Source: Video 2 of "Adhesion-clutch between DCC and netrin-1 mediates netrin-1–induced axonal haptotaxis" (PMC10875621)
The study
The authors culture embryonic (E16.5) mouse hippocampal neurons and ask how netrin-1, a guidance molecule attached to the surface the cells grow on, affects the growth cone (the motile tip of the growing axon), its actin and the forces it exerts.

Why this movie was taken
To follow actin filament movement inside axonal growth cones on two surfaces. The neurons express HaloTag-actin, fluorescently labelled so that actin appears as bright speckles (greyscale) that can be tracked over time. Two panels, each showing a different growth cone: left, labelled Polylysine, on a glass-bottom dish coated with polylysine alone (control); right, labelled Netrin-1, on a dish coated with polylysine and then netrin-1. No other treatment is described, and the neurons are apparently wild type. Fluorescence microscopy, one image every 5 s for 295 s (60 frames). No clock or scale bar is visible in the frames seen.

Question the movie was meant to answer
How do actin speckles move within the growth cone, and does their movement differ between the two coatings?

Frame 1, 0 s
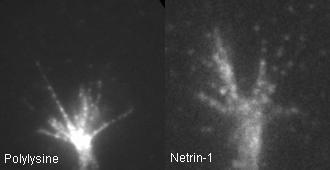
Each growth cone is the motile tip of a hippocampal axon, where actin filaments drive protrusion and pull on the surface. In growth cones generally, filaments polymerise at the leading membrane, bundled in filopodia and meshed in the lamellipodial veils between them. Membrane resistance and myosin II push and pull this network rearward, and it is disassembled nearer the axon. HaloTag-actin built into the network appears as speckles, so their movement reports this retrograde flow. In other work, netrin-1 signalling through its receptor DCC activates Pak1, which makes shootin1 bind the adhesion molecule L1-CAM and the actin network more strongly, slowing the flow and turning it into traction (PMC6080949). Netrin-1 fixed to the surface might act the same way, perhaps with DCC itself as an anchor, and comparing the two coatings tests this.

Both growth cones are already spread. On polylysine, thin filopodia fan out from a compact, saturated base, probably dense or thick with actin, and the speckles strung along them are well placed for tracking. On netrin-1, a broad axon shaft splits into thicker, speckled processes, the longest pointing forward; scattered spots beyond its outline may be debris or label on the dish. Expression and display scaling may differ, so brightness does not compare actin content, and one still frame says nothing yet about flow.

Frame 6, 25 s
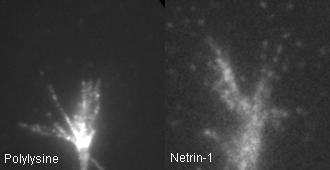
Actin in the polylysine growth cone flows rearward at a steady pace while individual filopodia come and go. In the long filopodium, the outermost speckle and those behind it move baseward together and the filopodium shortens, so flow is outpacing tip assembly there. In the central fan, speckles move baseward just as fast while the tips stay in place, which whole-filopodium retraction cannot explain: new filament at the tips must be replacing what flows away. The filopodium opposite the long one shortens within about 15 s and is nearly lost into the base, while a lateral one on the other side lengthens. A thin process also appears behind the base, pointing rearward.

On netrin-1, the leading process draws back a little while its speckles creep baseward, and its side branch folds toward it and merges by 20-25 s, probably as actin bundles zipper together or are drawn in by flow. A short process brightens beside the shaft. Some spots ahead of the second process move baseward, so they are actin speckles in faint filopodia, whereas the scattered spots farther out all shift slowly tipward together, as label or debris on a drifting dish would. That drift hides part of the flow on netrin-1.

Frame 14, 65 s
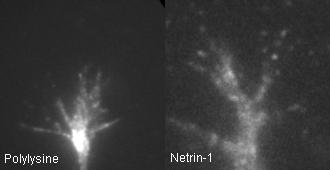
The polylysine growth cone keeps replacing filopodia rather than advancing. The long one loses visible actin along its outer shaft, leaving a short, dense inner segment by 65 s. Its outermost speckle keeps moving baseward without a jump, and speckles still lie in line beyond the dense segment at 65 s, so this is continued flow without enough tip assembly rather than a sudden recoil. A thread that reaches farther out at 55-60 s is gone by 65 s and may be a brief extension or a change of focus. The rear process is gone by 30 s. From about 35-40 s a filopodium lies on that flank, new or swung forward; it gains actin without lengthening, probably as its bundle thickens.

On netrin-1, the short process beside the shaft extends well outward by 40 s, then fills with actin. The dense actin of the leading process recedes baseward with its speckles, leaving fainter strands ahead and opening a gap, so the earlier merging was not lasting. Ahead of the second process, one bright speckle creeps steadily baseward, as flow in a faint filopodium would carry it, while the outermost spot only follows the drift of the dish and is therefore attached to the surface.

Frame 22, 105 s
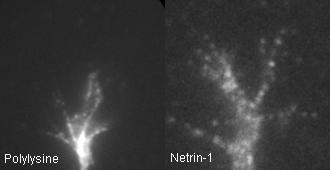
On netrin-1, actin flows rearward along the second process. Its brightest outlying speckle moves baseward at an even pace across the whole interval, and the filopodium fills with actin around and ahead of it, so assembly is probably supplying new filament as older actin leaves. The spot at the far end stays fixed to the dish and does not report flow. A second speckle, in a thin, nearly invisible filopodium between the two main processes, also moves baseward. In the leading process the dense actin continues to recede with its speckles, so assembly lags behind flow there. The opposite flank gains a side filopodium, first joined to the shaft by a faint line, then extended by a string of speckles at 100-105 s. Sharper beading at 105 s may partly be focus.

The polylysine growth cone reorganises while its flow continues. A faint actin veil spreads between the central processes and one lateral filopodium around 80-90 s, then largely clears, and both lateral filopodia end up shorter. The diffuse central actin resolves into distinct bundles, probably as the veil's network is drawn rearward, disassembled or bundled, and speckles in it keep moving baseward. The formerly long filopodium is beaded with speckles again by 85-95 s. Per frame, polylysine speckles cross about twice the image distance of those on netrin-1, although unmatched scales would change that ratio.

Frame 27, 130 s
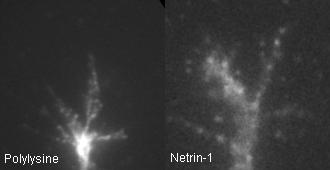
The polylysine growth cone re-extends its filopodia while remodelling their actin. The two strands of the central process draw together into a narrower, tapering bundle whose tip reaches farther forward even though its speckles keep moving baseward, so assembly at the tip is outpacing rearward transport. The lateral filopodium that had shortened first swings outward and briefly looks forked, then lengthens mostly within 5 s at 120-125 s. That jump may be a burst of assembly, or a bundle swinging into focus. The opposite flank spreads into several thin filopodia.

On netrin-1, slow rearward flow continues. In the second process, the inner bright speckle steps baseward at its earlier pace. The outer bright spot and the one at the far end hold still against the dish, so they are label stuck to the surface or actin held firmly at adhesions, and cannot show how flow varies along the filopodium. Along the flank filopodium, two neighbouring speckles creep inward nearly together. The newer side filopodium loses its beading to a dim line, supporting the earlier focus caveat.

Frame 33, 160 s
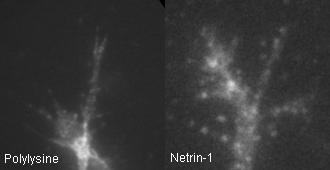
The polylysine growth cone extends a long central filopodium and spreads a veil on one flank. The central process narrows and gains length, forking at its tip by 155-160 s, while actin along it still flows baseward at about the earlier pace; assembly at the tip, rather than slower flow, probably explains the gain. The lateral filopodium that had jumped outward swings rearward between about 130 and 140 s, mostly keeping its actin; such pivoting suggests weak attachment along its shaft. From 145 s the opposite flank fills with a speckled meshwork, probably a branched veil between filopodia. The dense base dims over the same period, but bleaching or focus could contribute, so this does not show actin moving from base to veil.

On netrin-1, rearward flow is clear at the sides. Two speckles in the flank filopodium creep together toward the shaft, while one across the shaft moves the opposite way, also inward; stage drift cannot explain both. The second process is filled by a continuous shaft out to the fixed outer spots, whereas the leading process re-extends with faint forward and side projections, indicating protrusion alongside flow.

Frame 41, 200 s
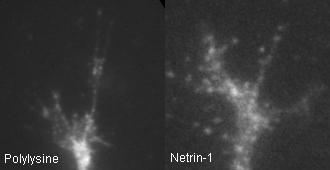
The polylysine growth cone shows retrograde flow and tip assembly together in one filopodium. The speckle cluster at the central fork moves steadily baseward, while from about 180 s faint strands extend well beyond it, ending in a speckle by 195-200 s. New filament at the tips probably keeps adding reach as older actin is carried back at an unchanged pace. This opposing motion rules out whole-filopodium retraction for this process. The rearward lateral filopodium shrinks away between 165 and 180 s. The flank veil first spreads, then thins into separate filopodia, consistent with meshwork being drawn inward, bundled or disassembled.

On netrin-1, actin in the leading process flows baseward along its length, and flank speckles edge toward the shaft. A speckle in the thin filopodium between the two main processes also steps baseward, well inside the fixed outer spots of the second process. The leading process develops a clearer side branch, and actin fills the gap between the opposite flank filopodium and the shaft as its faint outer end extends. Netrin-1 speckles mostly cover half or less of the image distance per frame covered on polylysine, even after allowing for drift of the dish, but unknown magnifications keep that from being a true speed difference.

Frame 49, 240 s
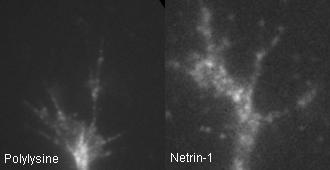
On polylysine, retrograde flow now outpaces tip assembly in the central filopodium. Its speckle cluster keeps moving baseward at much the same pace as during extension, a speckle farther out follows from about 215 s, and the faint strands that had reached ahead fade or withdraw by 240 s. Because flow has not clearly sped up, assembly at the tip has probably slowed, so the length gained earlier is being lost. The growth cone meanwhile spreads at its base: flank filopodia fan out with speckled veil between them, and the opposite lateral filopodium swings forward as actin fills in beside it.

On netrin-1, protrusion continues alongside flow whose speed now varies between filopodia. The leading process first extends a string of speckles forward, then fills with actin, and a broad meshwork forms where it branches. In the flank filopodium, two speckles move toward the shaft more than twice as fast as over the preceding minute. Across the shaft, the far end of the extended filopodium gathers a bright actin cluster by 215-225 s, which then travels quickly inward. Between the main processes, the neighbouring filopodium's speckle steps baseward and, from about 220 s, comes to lie on the second process, whose shaft bends as the two filopodia probably join. The outer spots there stay fixed to the dish.

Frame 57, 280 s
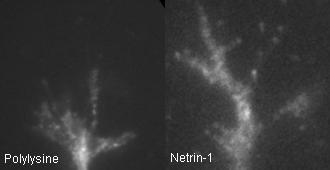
On polylysine, rearward flow still outpaces tip assembly in the central filopodium: its outer speckles move toward the base at the familiar pace and its faint tip follows them, while the shaft stays beaded with actin. A thin strand bows away to one side at about 245-255 s and is then lost. Two neighbouring lateral filopodia draw together by about 265 s, probably as their bundles zipper, and the resulting thicker process extends. The opposite fan shortens into a speckled veil, so protrusion is redistributed rather than uniformly lost.

On netrin-1, the second process loses actin along its shaft. The speckle at its bend creeps baseward and fades, another one nearer the base brightens at about 260 s, and the outer spots remain fixed to the dish, so no single speckle shows uneven flow here. New speckles ahead, in the neighbouring thin filopodium, move baseward. The leading meshwork compacts into two main prongs, with a short side branch by 280 s. A bright clump near the branch point creeps baseward, and new veil fills beside the shaft from about 260 s. The opposite flank filopodium's bright cluster keeps moving inward until about 265 s, then broadens as the filopodium between it and the shaft disappears from view; disassembly or defocus could cause that apparent gap.

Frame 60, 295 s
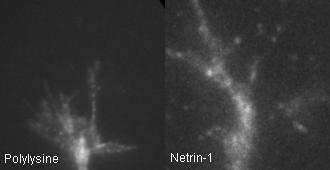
In the polylysine growth cone the central filopodium is still being carried back. The speckle at its tip keeps stepping baseward through 295 s, while actin fills the dim stretch just behind it by 285-290 s, so the dense shaft looks longer without gaining reach; its distal actin looks split into strands by 295 s. The opposite fan's speckled veil resolves into separate, longer filopodia, while faint veil fills in at the central filopodium's base, so protrusion resumes at the flank rather than in front. The lateral filopodium pivots rearward with little change in length, again suggesting weak attachment along its shaft.

On netrin-1, both leading prongs extend, reaching the edge of view by 290-295 s. Their side branch fills with actin by 285-290 s, then fades to a tip speckle. The speckle near the base of the second process goes on creeping baseward and elongates as actin appears ahead of it, while the two outer spots stay in place although little shaft is left between. The veil beside the shaft thins to a short row of speckles, and the opposite flank cluster disperses, though focus may contribute.

Flow and protrusion thus coexist on both coatings. Netrin-1 speckles mostly covered about half the image distance per frame, but one growth cone per coating without a scale does not establish slower flow.

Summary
The growth cone's reach depends on the balance between actin assembly at filopodial tips and retrograde flow, which carries older filaments toward the axon. Adhesions can convert this flow into traction.

On polylysine, filopodia turned over quickly over a steady rearward flow. The longest filopodium shortened and dimmed over the first 65 s as its speckles moved evenly baseward. A central bundle lengthened from about 105 to 160 s, and from 160 to 200 s new strands extended ahead while its speckles moved back, showing flow and probable tip assembly together. From about 200 s its reach was lost, and its tip speckle was still moving baseward at 295 s. Meanwhile, actin veil repeatedly spread and thinned on the flank.

On netrin-1, speckles moved rearward more slowly across the image, clearest in the second process (0-140 s), a thin neighbouring filopodium (50-250 s), the flanks and the leading process. The dense actin of the leading process receded over the first 100 s; the process then re-extended from about 130 s, filled with meshwork by 240 s, and sent two prongs to the edge of view by 290-295 s. The second process filled with actin, then lost most of its shaft by 295 s.

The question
Actin speckles move toward the base throughout on both coatings. On netrin-1, opposite flanks both moved inward at 130-160 s, which drift cannot explain. The netrin-1 dish did drift slowly tipward, mainly in the first two minutes, hiding part of the flow.

After allowing for that drift, most netrin-1 speckles covered about half or less of the image distance per frame covered on polylysine. This is the direction expected if netrin-1 strengthens coupling between actin and substrate: in other work, netrin-1 slowed actin flow in hippocampal growth cones on L1-CAM (PMC6080949). In the same paper's Supplementary Video 3, wild-type filopodia on netrin-1 also show slower speckles than shootin1-knockout ones. The present movie does not establish slower flow: there is one growth cone per coating, no scale bar, changing focus, and some netrin-1 flank actin moved as fast as on polylysine after 200 s. It also measures neither adhesion nor force. Calibrated tracking across many cells is needed.

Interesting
1. The central polylysine filopodium gained and then lost length while its flow speed averaged within about 10% between the two phases, so changing tip assembly probably set its length. In Aplysia-type growth cones too, the network is expected to retract whenever net assembly falls below flow (PMC3281045). Confidence is good for the steady flow and moderate for the cause, because assembly was not labelled. Tracking flow and tip position with labelled Ena/VASP or formin, then acutely inhibiting assembly or myosin II, would separate the two.

2. On netrin-1, flow was not uniform: flank speckles more than doubled their pace after about 200 s, and a cluster on the opposite flank moved quickly inward at 225-265 s, while a speckle between the main processes kept its slow pace. Coupling may be lost locally in single filopodia. Confidence is moderate for the speeds and low for the cause. Two spots at the end of the second process stayed fixed to the dish for the whole movie; they may be surface label or firmly anchored actin. Imaging actin with labelled shootin1 or DCC, plus traction mapping, would test both.

3. On polylysine, lateral filopodia pivoted with little loss of length (about 130-140 and 280-295 s). Adhesion may be confined to the tip or base, or be weak throughout. The movements are fairly clear, but the mechanism is uncertain. Interference reflection microscopy or TIRF of adhesion proteins, with z-stacks to exclude tilting, would test it.

